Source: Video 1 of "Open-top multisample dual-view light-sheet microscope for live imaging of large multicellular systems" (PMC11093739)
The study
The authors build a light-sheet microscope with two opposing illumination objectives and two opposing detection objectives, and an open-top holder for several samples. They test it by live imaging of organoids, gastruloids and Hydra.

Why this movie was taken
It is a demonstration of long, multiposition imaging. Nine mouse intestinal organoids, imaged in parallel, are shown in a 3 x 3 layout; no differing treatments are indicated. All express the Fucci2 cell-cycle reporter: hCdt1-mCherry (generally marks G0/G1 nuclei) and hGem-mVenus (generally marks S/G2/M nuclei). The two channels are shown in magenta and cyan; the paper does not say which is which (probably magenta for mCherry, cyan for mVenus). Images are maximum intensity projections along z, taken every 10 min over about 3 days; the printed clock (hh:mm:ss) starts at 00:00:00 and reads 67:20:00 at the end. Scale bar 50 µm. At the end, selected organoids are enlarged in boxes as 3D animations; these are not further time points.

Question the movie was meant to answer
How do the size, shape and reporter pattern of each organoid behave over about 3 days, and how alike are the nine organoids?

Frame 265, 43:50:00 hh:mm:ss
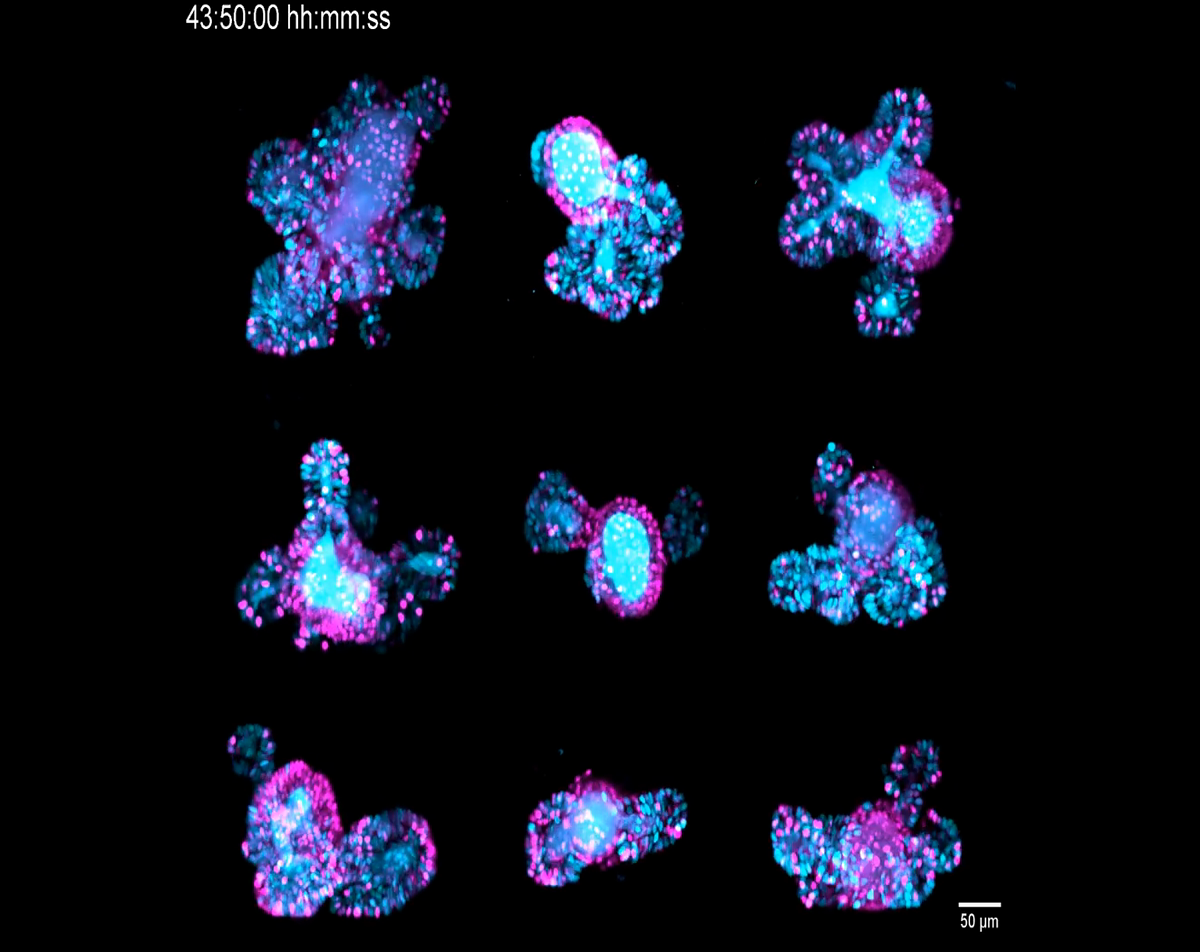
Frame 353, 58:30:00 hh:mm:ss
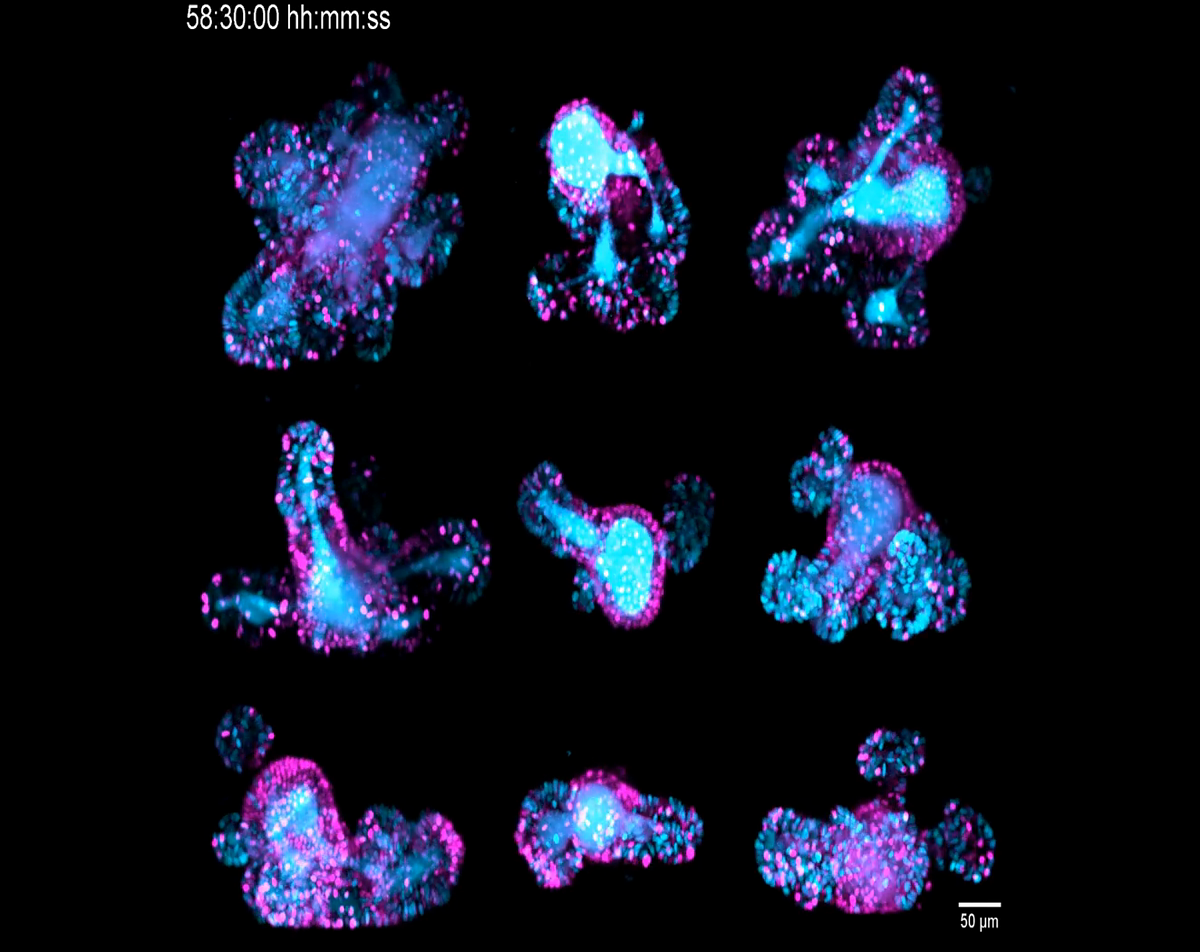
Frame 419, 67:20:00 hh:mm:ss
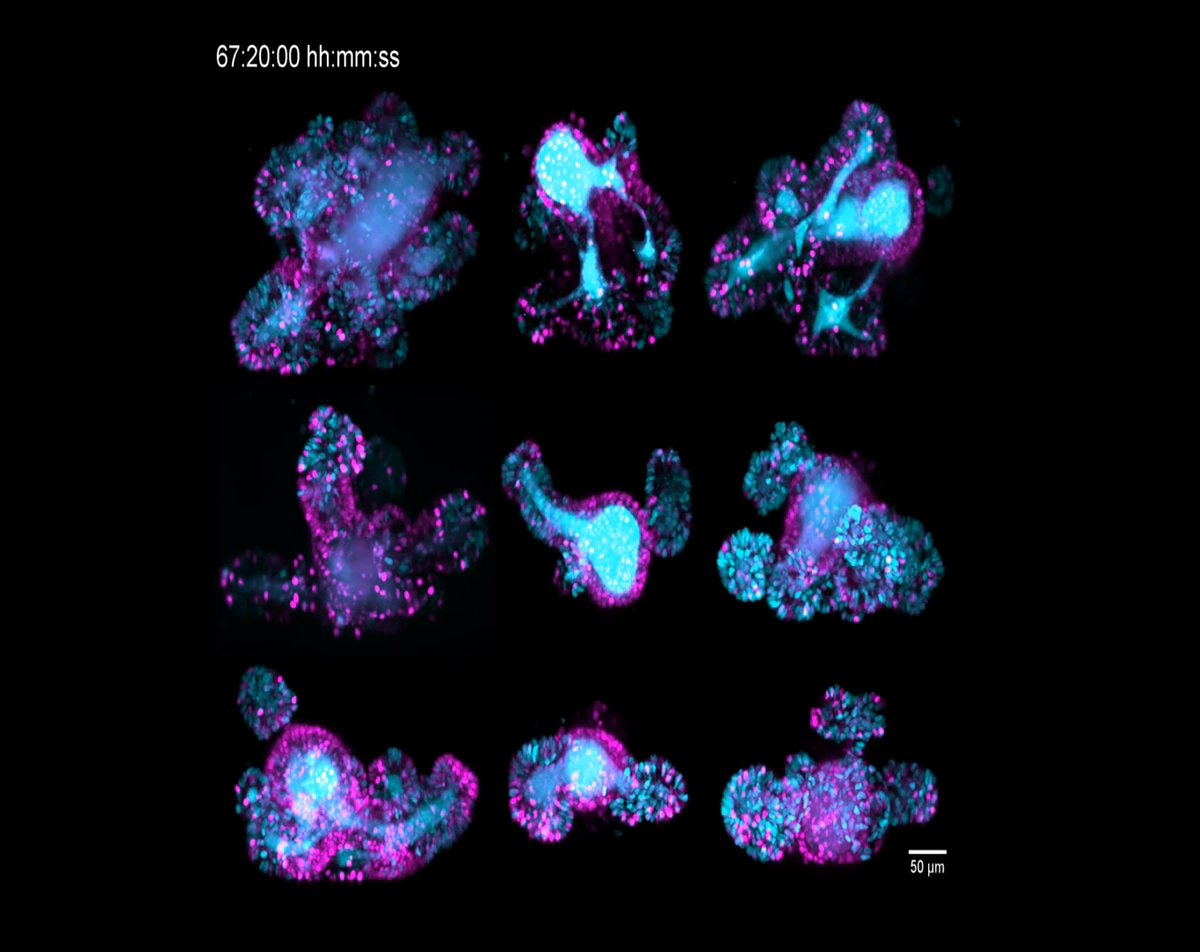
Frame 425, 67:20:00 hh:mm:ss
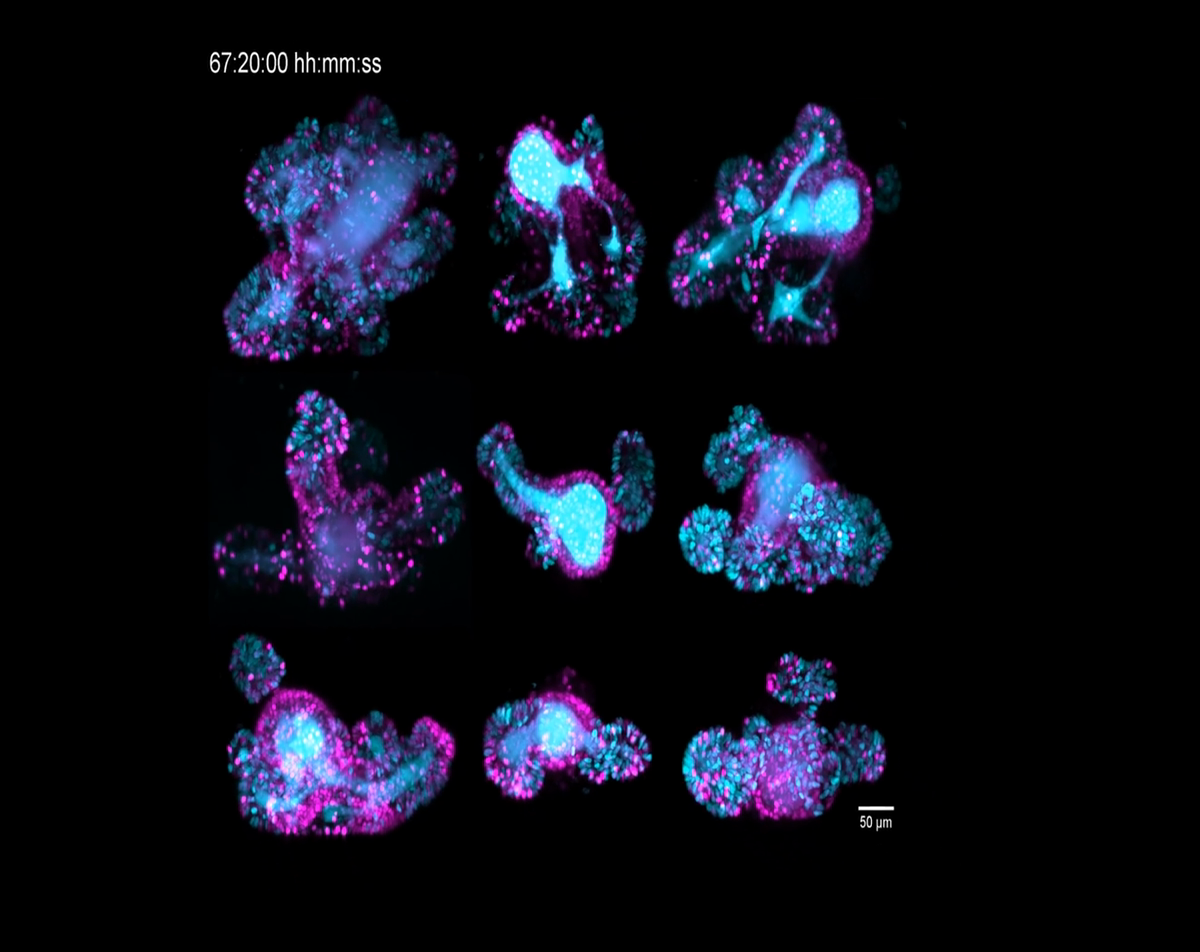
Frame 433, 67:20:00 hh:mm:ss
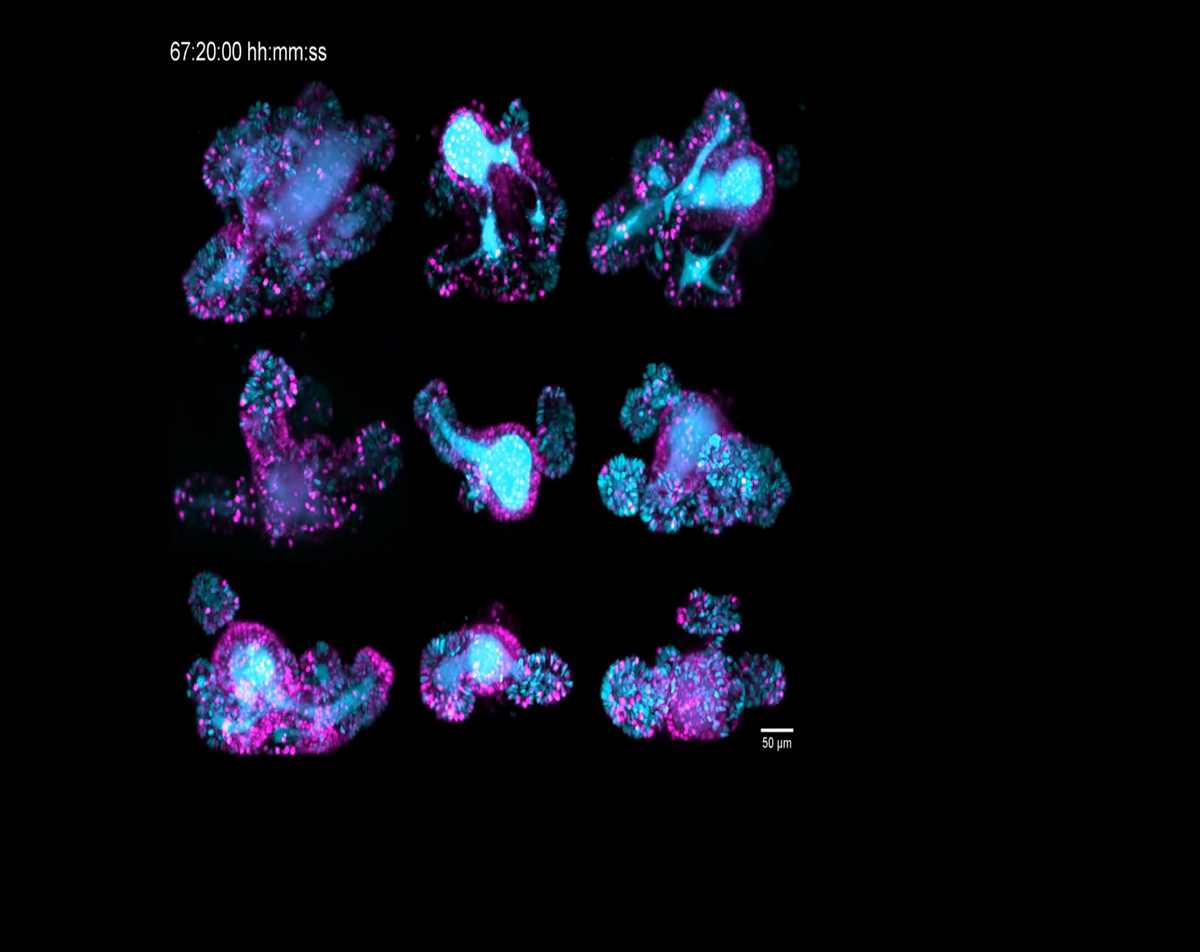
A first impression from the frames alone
Crypts of one organoid lose hGem nuclei and become sparse while their lumens fill as cone-shaped pockets. Frames: from about 49 h the dense hGem-rich crypt mass opens into a sparse ring of nuclei around a sharply tapering luminal signal, and an hCdt1-rich patch forms toward the body. The oval body stays bright and its neighbours keep dense hGem crypts. Inference: a local switch out of the cycle, cell loss into the lumen, or stretching by luminal filling could act here. The near coincidence of sparser nuclei and brighter lumen fits either shed cells filling the lumen or a lumen that expands and spreads the cells apart.

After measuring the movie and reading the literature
One gut organoid's crypts dim their division-linked signal
Over the last 20 hours the crypts of one of nine mouse gut organoids gradually lose most of the glow that marks cells preparing to divide, without a measured fall in visible nuclei; two other organoids reach similarly low levels, and whether the cells stop dividing was not tested.

Whether these crypt cells stop dividing could not be tested: that needs tracked cells or counted divisions in the raw 3D stacks. What can be measured is brightness in a projection.

The top-middle organoid has a bright oval body and a mass of crypts below and to the right. Until about 46 h the crypts are crowded with nuclei bright in hGem, which generally marks S/G2/M. Over the next 20 h that signal drains. The share of hGem-bright edge nuclei falls from 0.78 of 60 to 0.19 of 89. In the bottom crypt, rim hGem falls 85% and hCdt1 36%.

Some results resist a plain switch out of the cycle. The share of nuclei in which hGem exceeds hCdt1 falls only from 0.63 to 0.43, and the hCdt1-bright share does not rise. Even the brightest hGem nuclei dim, the 98th percentile going from 297 to 142. Over the whole organoid hCdt1 also drops 42%. A weaker reporter is thus a serious rival. Against a general display fade, an outgrowth of the same organoid keeps a median of 153 on 13 nuclei, although it has dimmed too.

Two parts of the first reading do not hold. Cell loss is not shown: brightness-independent edge detections rise from 25 to 31 while the outline lengthens from 212 to 351 px. Nor are the lumens generally filling. The lower cone is visible at f239-259 and keeps its area from f309, though near the display ceiling, and a side duct dims. The right pocket is the exception: it brightens between f345 and f357, then stays flat.

The event is not private to this organoid. Three of nine organoids end with fewer than 0.2 of edge nuclei hGem-bright, and five of nine lose more than half of their earlier share. This one is late and fast.

Ordinary maturation remains the best explanation, at about 55%. The paper describes crypt and villus formation, G0/G1-arrested Paneth cells and villus enterocytes; the dim hCdt1 neck and the persistent bright hCdt1 nuclei fit that, by inference. Its figures plot hCdt1 in single cells, not hGem per organoid. A tracked organoid crypt with declining proliferation is already in print, as is debris in the closed lumen. What is left is a modest comparison of nine organoids that differ in when their hGem fades. Counting divisions in organoids 2, 3 and 6 from 46 to 67 h would separate cycle exit from a dimmer reporter.

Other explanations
1. Lower hGem reporter level without cycle exit (expression or selective bleaching), ~25%. For: nuclei stay hGem-dominant but dim, including the brightest; 5 of 9 organoids lose more than half of their bright share. Against: organoids 6 and 9, in the same series, and the outgrowth stay brighter.

2. Stress or medium depletion slowing division, ~10%; overlaps with the best explanation. For: late; a single addition of medium is described and no change mentioned. Against: four organoids keep most of their hGem-bright share; outlines keep growing. No direct test.

3. Cell death or shedding as main cause, ~4%. For: bright luminal contents; right pocket brightens f345-357. Against: rim detections rise, cone flat, left duct dims, no burst of fragments seen.

4. Lumen expansion spreading cells, ~3%. Rim lengthens 1.65-fold and linear density falls ~25%, but per-nucleus hGem also falls.

5. Display, depth or rotation, ~3%. For: hCdt1 falls too (36% bottom crypt, 42% whole rim). Against: hGem falls more, and the outgrowth differs. Raw 3D data not available.

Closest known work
Nearest: PMC9708068 (passages opened): all cells tracked in crypts of mouse intestinal organoids for up to 65 h; most crypts kept a constant number of proliferating cells, two grew, and crypt 7 decayed (alpha = -0.25). Same: crypts differ in proliferative balance and one declines. Differs: divisions tracked there, with H2B-mCherry; here only hGem brightness. Left as new: an hGem comparison across nine organoids, with 3 of 9 ending below 0.2.

PMC10438469 (passages opened): cells stop proliferating as they move up; the closed lumen accumulates debris. Differs: no hGem decline across an organoid in passages read.

PMC9388485 (passages opened): light-sheet lineage trees; failed-division progeny often extruded into the lumen. Differs: early growth from single cells.

PMC5702049 (passages opened): nuclear migration in organoid crypts; no relevant Fucci passage returned.

PMC4922642 (not opened, search result): Paneth-rich regions in crypt fission; only a lead.

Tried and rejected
First whole-organoid peak count was confounded because the lumen mask swallowed crypt nuclei; replaced by rim-based counts. Cone area before f309 rejected: bright nuclei merge with it. Organoid 3 upper percentiles in a check not used, probably lumen. The small fixed outgrowth box of a check was widened in a check. The right-crypt-edge box in a check has too few nuclei early on (0-3) to use. The claim that all neighbours keep dense hGem crypts was rejected. No spliced or repeated frames at onset in the checks printed. Mitoses not counted: nuclei are about 6 px wide in a projection.

